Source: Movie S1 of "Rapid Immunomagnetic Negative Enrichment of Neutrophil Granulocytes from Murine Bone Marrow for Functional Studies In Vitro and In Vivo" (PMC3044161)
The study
The authors developed an antibody cocktail that removes other cell types from mouse bone marrow, leaving neutrophils unlabelled by antibody, and test how the isolated cells perform in culture and after transfer into mice.

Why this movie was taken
It is one of the in vivo tests. Negatively isolated C57BL/6 neutrophils were stained with CellTracker Orange (red) and injected i.v., with FITC-dextran (40 kDa; green to yellow here, marks the inside of blood vessels), into an untreated C57BL/6 recipient. The anaesthetised mouse was imaged by intravital 2-photon microscopy in the cortex region, through thinned skull (methods; the caption says surgically opened). Left panel: overview of the imaged area, scale bar 50 µm. Right panel: close-up of a vessel. The printed clock runs from 0 to 262 s; the methods give 0.16 frames per second (about 6 s per frame). Whether both panels follow the clock throughout is not stated.

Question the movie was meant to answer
Can the transferred neutrophils be detected by direct microscopy in the living recipient, and if so, where are they and what do they do?

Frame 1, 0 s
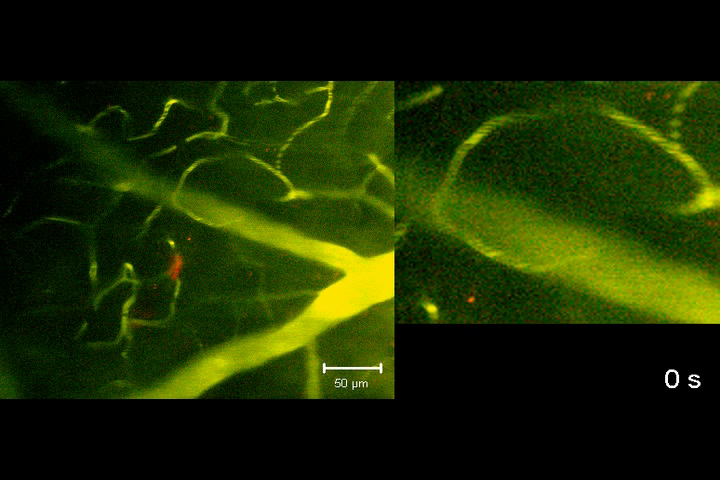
The cortical microcirculation of a living mouse is carrying blood, and the question is whether neutrophils transferred from another mouse's marrow travel in it, lodge in it or leave it. FITC-dextran marks the plasma: it fills a broad trunk where two large vessels meet, probably surface veins, and the narrow, looping capillaries around them. The tissue between stays dark, so the endothelial barrier is holding the tracer in, at least grossly. Dark stripes across several capillaries, including the loop in the close-up, are most likely red cells, which exclude dextran and are caught moving as the laser scans, so these capillaries are probably perfused.

Neutrophils are about as wide as or wider than a capillary, and stiffer than red cells, so they normally squeeze through by elongating and often pause. In the overview, one CellTracker Orange-positive body, roughly 20 µm long, sits where a capillary divides in two and reaches into one of the daughters, as expected of a deformed neutrophil held inside the lumen; two cells in line could look similar. A fainter, diffuse signal lies beside a neighbouring capillary. The close-up loop holds no clear labelled cell yet. One frame cannot separate arrest from slow passage, and at about 6 s per frame, freely flowing cells would mostly be missed.

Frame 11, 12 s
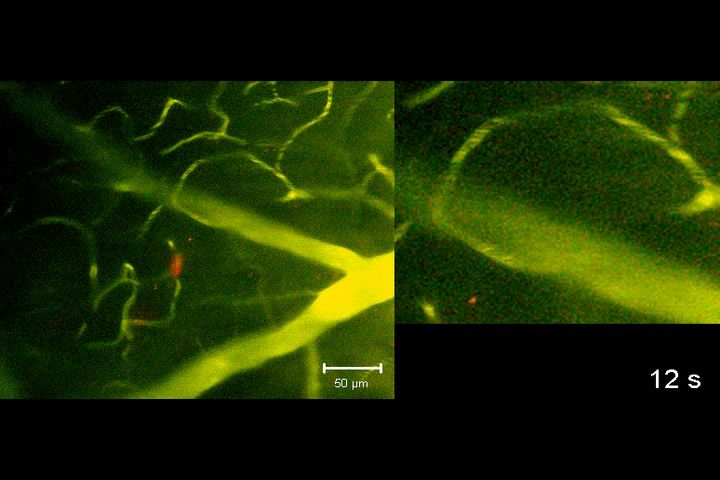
The transferred neutrophils are behaving in two ways: one is held in a capillary, while another probably passes through a neighbouring one with the blood. In the overview, the large CellTracker Orange-positive body stays at the same capillary junction, with almost the same elongated form, through 12 s. That favours retention over a quick squeeze-through, although 12 s cannot separate mechanical lodging from adhesion.

In the close-up, a thin labelled streak appears at 6 s where the capillary loop bends beside the large vessel, and by 12 s it is gone. A cell flowing past would cross only a few scan lines and be drawn as such a sliver, so its shape is probably not the cell's own; a labelled fragment could look similar. One appearance gives no direction or speed. The red-cell stripes along this loop change between scans, supporting continued flow.

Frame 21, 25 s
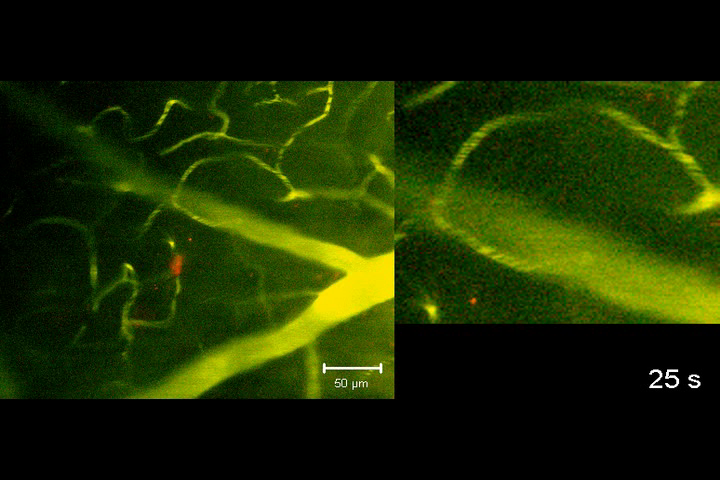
The large CellTracker Orange-positive body is still held at its capillary junction at 25 s. Its upper end has not moved, while its lower end, which reaches into one daughter capillary, has drawn back by about 3 µm, shortening the cell from about 19 to 16 µm. This is retention rather than onward squeezing, although so small a change may be shape change or a slow shift of the imaged plane. Nothing shows it crossing the vessel wall. Plasma stays bright at both ends of the body, and the short dark gaps in the segment beside it suggest that red cells still reach this capillary, though whether blood gets past the cell is not resolved. Mechanical lodging and adhesion remain equally open.

Blood keeps moving nearby: the red-cell stripes in the close-up loop are rearranged at 18 s and again at 25 s, so the held cell has not stopped flow in this neighbouring loop. No second labelled streak crosses the loop, so the earlier passage remains a single event. The small labelled specks between the capillaries also stay fixed; they are too small to be whole neutrophils and are probably debris, autofluorescent material or the edges of deeper cells.

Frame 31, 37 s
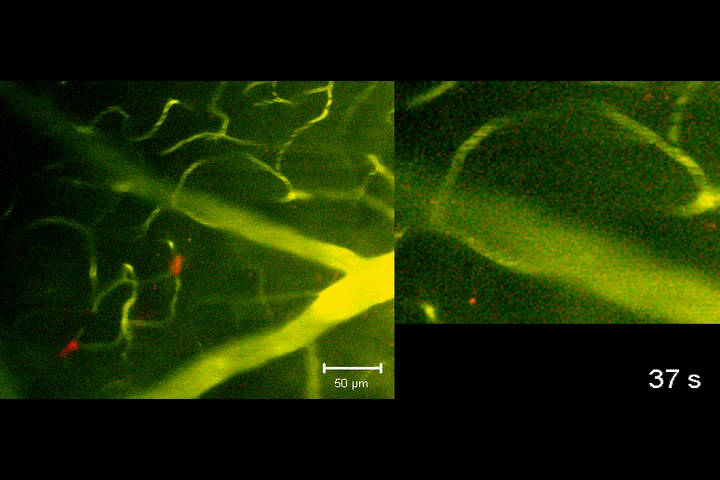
A second transferred neutrophil is probably moving through the capillary network beside the held cell. At 31 s a CellTracker Orange-positive body sits in the neighbouring capillary where it branches; by 37 s that site is clear, and a labelled body of about neutrophil size lies at the far end of the side branch. If they are the same cell, it travelled roughly 60 µm in 6 s, averaging about 10 µm/s. Red cells in cortical capillaries usually move far faster, so the neutrophil probably squeezed slowly or paused before moving on. Two different cells remain possible.

The side branch, dim at 25 s, refills with dextran-bright plasma at 31 s. A slow neutrophil can hold red cells back and leave a plasma-rich gap ahead, but the same branch was bright up to 18 s with no labelled cell in sight, so its filling also varies for other reasons and this cause is unproven.

The first cell stays lodged throughout, so neighbouring capillaries hold one cell and probably let another pass.

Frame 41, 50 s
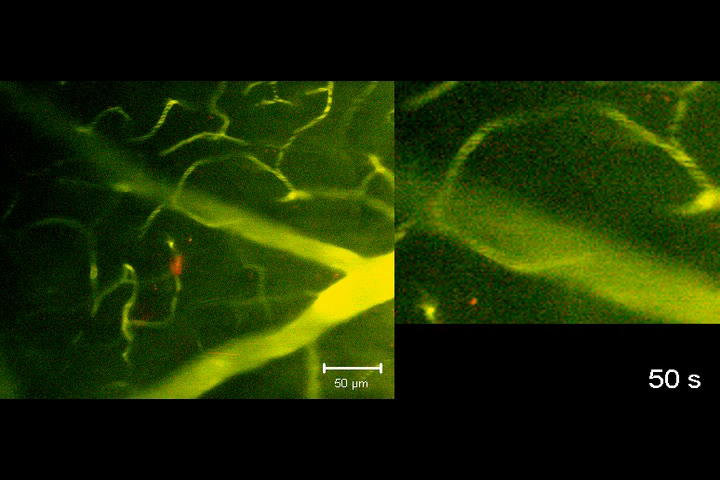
The second transferred neutrophil did not lodge. The labelled body at the far end of the side branch at 37 s is gone by 43 s and has not returned at 50 s, so it occupied that site for less than about 12 s. It was most likely carried onward by blood into a vessel outside the imaged plane; a focus shift could also hide it, but the first cell stays visible nearby.

The side branch also loses its dextran brightness as the cell leaves. That fits a slow neutrophil holding red cells back, which then refill the branch, but the branch was equally bright before 25 s with no labelled cell there, so the link is only suggestive.

The first neutrophil keeps its place and an elongated form, now about 15 µm long, for 50 s. Red-cell stripes in the close-up loop still rearrange, so perfusion continues there. At 50 s thin labelled streaks lie within the lower large vessel, probably marking one or two neutrophils carried fast in the main stream.

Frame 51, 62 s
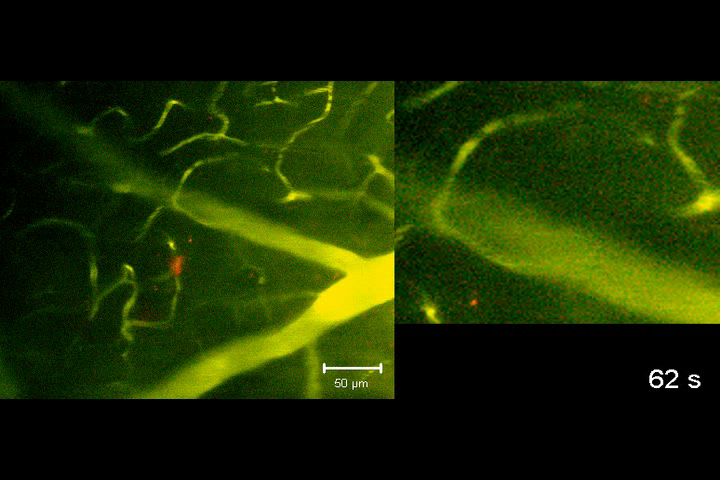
Blood is being redistributed in the capillary loop beside the large vessel. At 56 s the loop is still filled and finely striped, but by 62 s the arm running from its top to the downstream or upstream junction has gone almost dark over some 25 µm, apart from one faint plasma spot. Meanwhile the opposite arm and the branch meeting the loop near that junction look brighter and smoother, with fewer red-cell gaps. Packed red cells behind a brief blockage, with plasma-rich blood elsewhere, could produce this; leukocytes are known to stall cortical capillaries. No CellTracker Orange-positive cell is visible here, so any plug would be an unlabelled host cell or red cells. A small focus shift is less likely, because the neighbouring capillaries keep their form and sharpness in the same scan.

The first neutrophil remains lodged after 62 s. The dark gaps in the segment beside it shift between scans, suggesting that red cells still move there. No new transferred cell appears.

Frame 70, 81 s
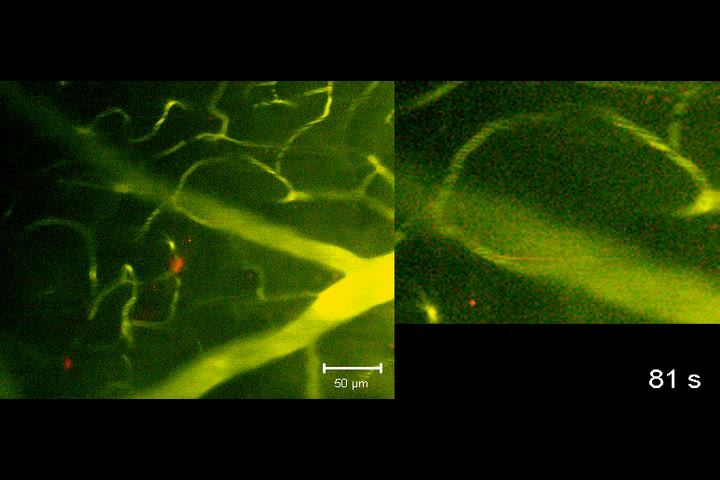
Blood flow in the capillary loop slows or breaks up, then recovers, while more transferred neutrophils arrive. The arm that was dark at 62 s holds plasma again by 68 s, when a sharp-edged dark gap lies in the opposite arm; at 75 s the top of the loop is dark instead. Gaps that change place while neighbouring segments stay bright fit packed red cells, or an unlabelled plug, alternating with plasma. By 81 s fine, regular stripes fill both arms, suggesting steadier, faster red-cell flow. The cause of the disturbance is not visible.

At 81 s a thin CellTracker Orange-positive streak appears where the loop runs along the large vessel, probably a second fast passage; which vessel carries it is unclear. A separate labelled body of about neutrophil size also appears away from the lodged cell, probably blood-borne in a poorly visible capillary. The first neutrophil is still at its junction but has become compact, about 12 µm long against 19 µm at the start, because its lower end has withdrawn from the daughter capillary. It may be rounding up or slipping partly out of the imaged plane.

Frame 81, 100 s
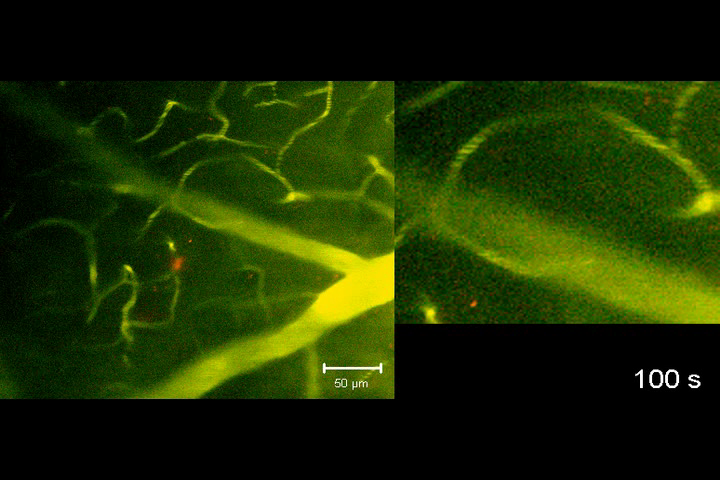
The loop capillary's blood flow is intermittent, so the recovery at 81 s was only temporary. By 87 s the top of the loop is dark, the arm toward the large vessel has coarse, uneven gaps, and the opposite arm holds smooth, plasma-rich blood. At 93 s the top partly refills while a sharp dark gap splits a long plasma segment; by 100 s fine stripes return. Red cells are probably travelling in uneven clusters, though stripe spacing depends on their number as well as their speed.

The disturbance follows the labelled streak, so a passing neutrophil could have contributed, but similar breaks occurred before it. The plasma-bright capillary over the large vessel runs close to the streak's position, without proving that it carried the cell.

The streak and the separate labelled body are both gone by 87 s, consistent with transient passage. The first neutrophil is still present at 100 s with no visible extravasation, but only about 10 µm of it and half its original label remain visible, so its grip on the junction, or its depth, is changing.

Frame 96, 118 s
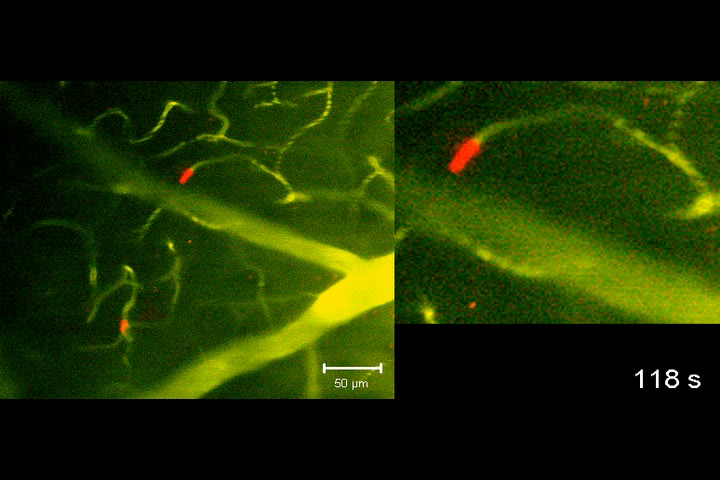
The neutrophil lodged since the start has probably come free, so its retention was a long but reversible stall. It does not leave without warning: by 112 s its visible part is only about 8 µm long, with a third of its original label, confined to the vessel just above the junction. By 118 s the site is empty and a CellTracker Orange-positive body sits at a branch farther along the connected capillaries. If this is the same cell, it covered roughly 90 µm in 6 s, about 15 µm/s, too fast for crawling and thus carried by blood. The shrinking could also mean that it slid out of the imaged plane and another cell arrived. Plasma fills the emptied junction, while the connecting side branch darkens and another branch beyond the cell brightens, again suggesting rerouted red cells and plasma. A release argues against lasting firm adhesion, but mechanical lodging and weak adhesion both remain possible.

Another labelled neutrophil enters the loop between 112 and 118 s, squeezed into a rod about 15 µm long. Its full outline means it is slow or paused. Smooth plasma on one side and darkness on the other suggest packed red cells behind it, with flow toward the loop's top. At 106 s, a thin labelled streak in the large vessel probably marks a much faster cell.

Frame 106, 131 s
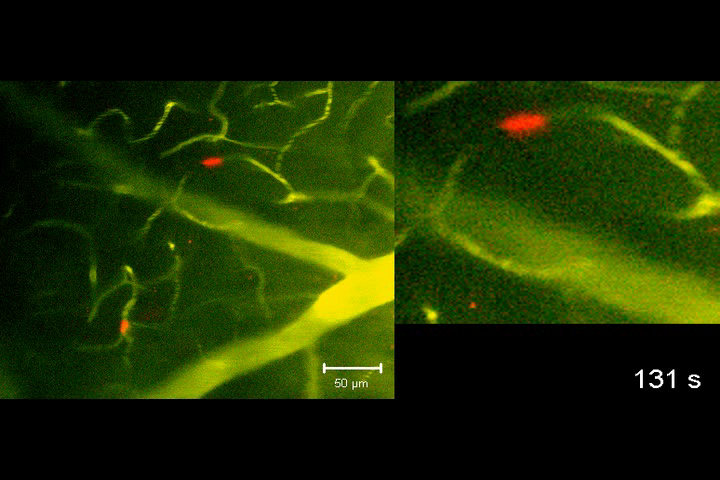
The neutrophil in the loop capillary is being pushed slowly along the lumen toward the loop's top, confirming the flow direction inferred at 118 s. It advances about 12 µm in each of two successive scans, roughly 2 µm/s. That steady pace greatly exceeds the usual 10-20 µm/min of neutrophil crawling and is well below typical capillary red-cell speeds, so blood pressure is probably squeezing a tight-fitting cell against wall friction. The neutrophil stays elongated and turns with the vessel, showing that it deforms to fit.

The arm ahead becomes smooth and dextran-bright by 131 s, as expected if the cell holds red cells back while plasma leaks past. Behind it, the previously dark arm partly regains plasma and appears continuous with the capillary over the large vessel, making that the likely entry route.

The other neutrophil, probably the one released earlier, has now stayed at its branch for 12 s, suggesting a second stall. Neither cell visibly leaves the blood.

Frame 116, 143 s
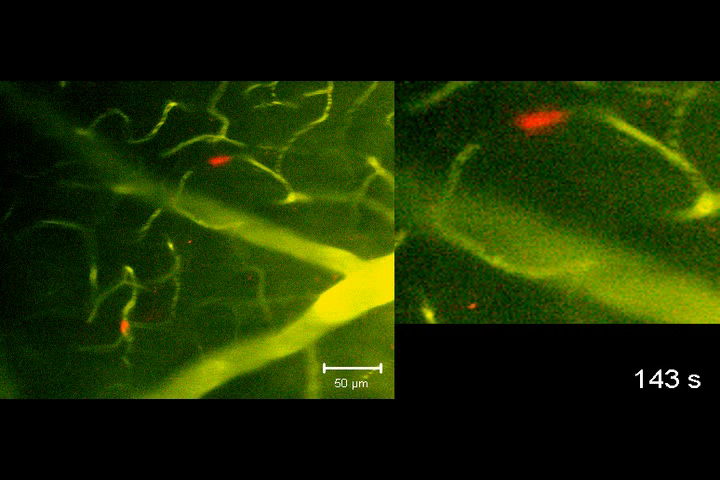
The neutrophil in the loop capillary has slowed sharply, so its passage looks like a series of slow and faster steps rather than the steady push I described at 131 s. It advances only about 1 µm by 137 s, then roughly 4 µm by 143 s, staying elongated. Greater wall friction, a slightly narrower lumen or transient adhesion could each slow it. At this pace speed alone no longer excludes crawling, but pressure-driven squeezing remains likelier given its faster start.

Behind it, dextran-bright plasma extends a little farther along the trailing arm but ends short of the cell. The dark stretch between probably holds packed red cells queued behind the neutrophil. The arm ahead stays smooth and bright, as expected while few red cells get past.

The other neutrophil remains at its branch, now for 25 s, strengthening the case for a second stall. Plasma is visible on both sides of it, and neither cell visibly leaves the vessel.

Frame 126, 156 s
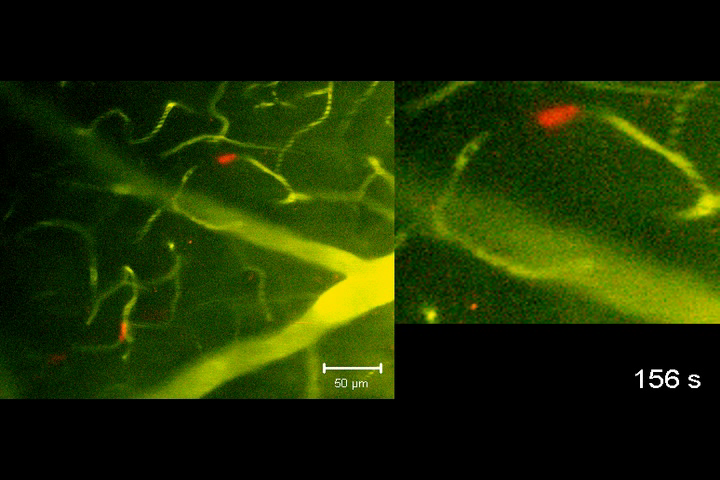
The neutrophil in the loop capillary takes another step and then nearly stops. By 150 s its front and rear both advance about 6 µm; by 156 s neither end moves more than about 1 µm. The cell keeps its length, near 16 to 17 µm, so it slides forward as one body and pauses again rather than being visibly compressed against an obstacle. A tighter stretch of lumen or brief adhesion could stop it. The bright arm ahead shows one narrow dark gap at 150 s, gone by 156 s: probably a lone red cell, so flow past the neutrophil may be reduced rather than abolished.

The neutrophil at the branch lengthens from about 13 to 18 µm and shifts a few micrometres toward the side branch at 156 s, perhaps starting to yield. A dim third labelled body appears some 60 µm away, in a poorly visible or deeper vessel. At 150 s a thin labelled streak crosses a vessel below the trunk, and at 156 s another lies in the lower large vessel, probably further fast passages. No cell visibly leaves the blood.

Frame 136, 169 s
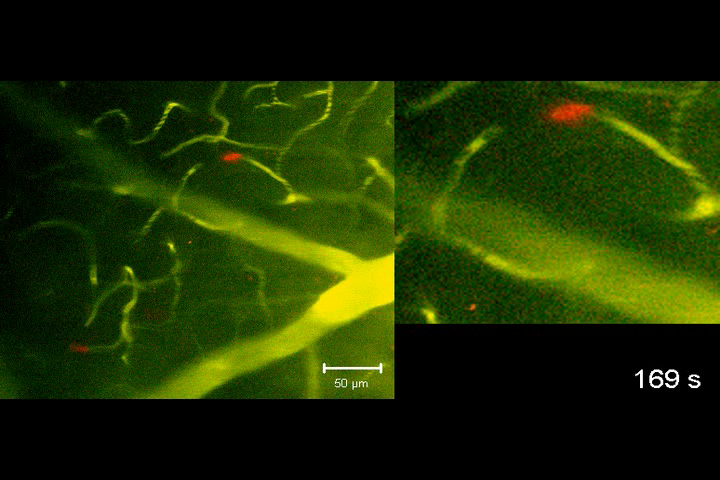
The neutrophil held at the branch has let go, ending a second stall of about 40 s. Its site is empty and refilled with plasma by 162 s, and a dimmer CellTracker Orange-positive body of similar size lies along the side capillary leading away. If this is the same cell, it was carried roughly 35 µm within 6 s and then moved only about 6 µm farther by 169 s, so blood flow probably freed it before another tight stretch slowed it. The third labelled body could instead have approached the branch, but the continued movement away from it makes this less likely.

The neutrophil in the loop pauses through 162 s, then takes another step: its front advances about 5 µm and its rear slightly less, leaving it longer and more tapered. The plasma behind it moves up by a similar distance, as if the queued red cells advance with it. This favours pressure-driven squeezing, although crawling could also reach this pace. No cell visibly leaves the blood.

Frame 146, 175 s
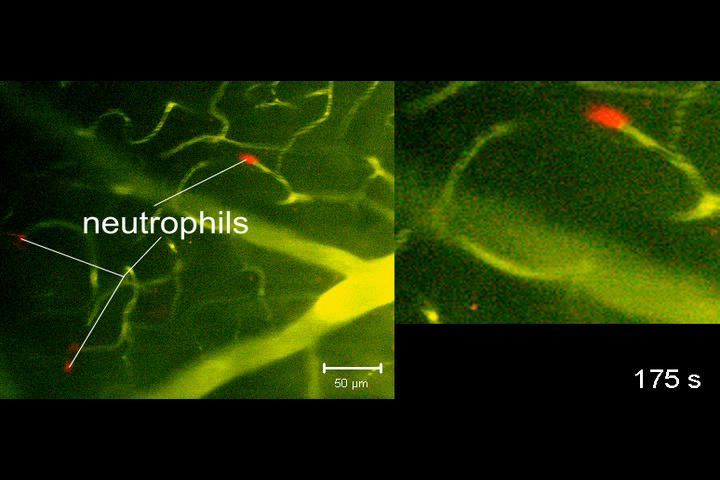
The loop neutrophil is released into its fastest step since the start of its slow passage. It moves about 14 µm within 6 s, roughly 2.4 µm/s, past the loop's top and into the descending arm. That is far above usual neutrophil crawling, so blood pressure pushing it past a tight stretch now explains this step better. Its rear advances slightly more than its front, leaving it shorter and plumper, as expected if the lumen widens or resistance builds ahead. The dark stretch behind it lengthens, consistent with more queued red cells; a narrow notch in the plasma ahead may be a red cell that slipped past.

At the far side capillary, the labelled signal now forms a dim remnant and a second spot about 17 µm beyond. One neutrophil may be stretching round a bend, or a second may have arrived. Another labelled body with a thin streak appears in a distant, poorly visible vessel, and the authors mark it as a neutrophil. No cell visibly leaves the blood.

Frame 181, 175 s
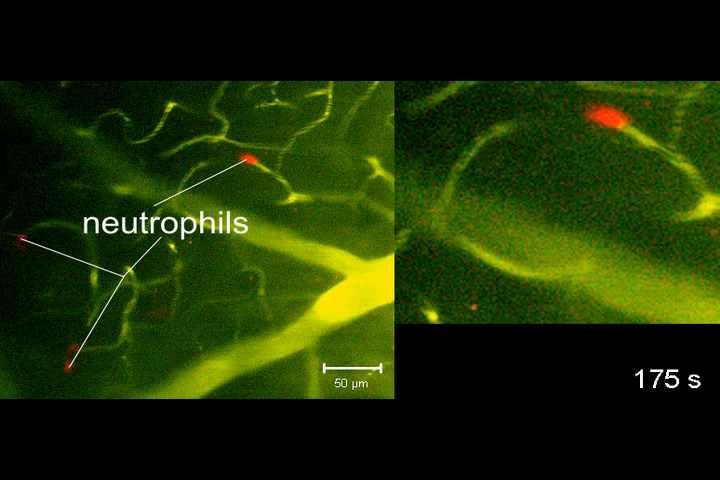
No biological time passes here: the clock stays at 175 s, and even the red-cell stripes, which rearranged between earlier scans, keep the same pattern. This is the same scan held on screen for labelling, so the unchanged neutrophil positions are not evidence of a new stall, and the loop neutrophil's latest step still stands as its last known movement.

The held scan does give a count: the authors mark three transferred neutrophils present at once, one in the loop's descending arm, one in the distant vessel and one at the farther spot beyond the side capillary. They leave the dim remnant behind that last spot unmarked, which fits one stretched cell, although a second, deeper cell is not excluded. The loop neutrophil clearly lies in line with dextran-filled plasma, inside the capillary. The other two are probably intravascular too, but their vessels are too faint here to show it directly.

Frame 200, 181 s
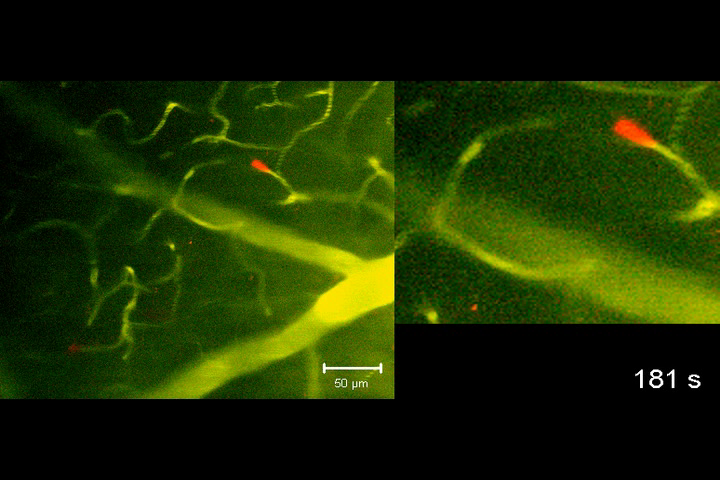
The loop neutrophil keeps its fast pace as blood pressure drives it down the descending arm. Front and rear both advance about 12 µm in 6 s, again about 2 µm/s, so the 175 s release was not an isolated jump. Its leading end narrows to a cone while the rear stays blunt, as expected of a soft cell pushed into a tighter lumen. Plasma in the trailing arm moves up by a similar distance, but a dark stretch still separates it from the cell, so the probable red-cell queue is following. The plasma ahead stays bright and smooth.

The neutrophil in the distant vessel is gone, fitting transient, blood-borne passage. Beyond the side capillary, the farther spot has also gone while the dim signal behind it remains. I favoured one stretched cell at 175 s; two separate cells, one swept onward and one still held, now look likelier, although rear-ward retraction or a focus change remains possible.

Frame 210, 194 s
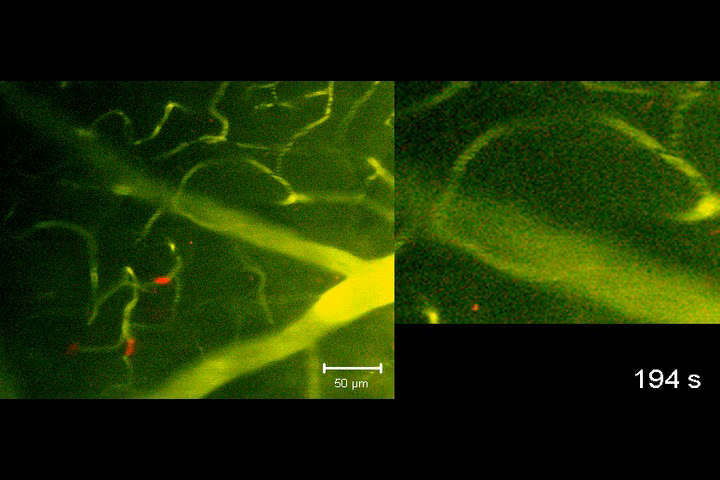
The loop capillary clears its neutrophil and red-cell flow returns. Between 181 and 187 s the cell leaves the loop, so it covered at least the remaining 40 µm or so to the junction, more than 6 µm/s and faster than any earlier step. Its exit was not caught, but blood probably carried it onward after about 70 s of slow passage. By 187 s fine red-cell stripes cross both arms, and at 194 s the loop is continuous. The bright plasma in the capillary over the large vessel also fades, as expected if red cells refill it. This rapid recovery supports the queue inferred behind the cell.

Elsewhere, a CellTracker Orange-positive body appears at 187 s about 15 µm beyond the spot of the earlier second stall, past the point where the side branch leaves and at the mouth of a narrower continuing capillary; by 194 s it has crept about 3 µm farther in and looks longer. Another, about 15 µm long, appears at 194 s in the capillary that seems to link this vessel to the first cell's original junction, roughly 15 µm from where that cell sat. Neither spot repeats an earlier one exactly, so several neighbouring tight places, rather than a single trap, may be slowing cells. The dim body remains, favouring a separate held cell.

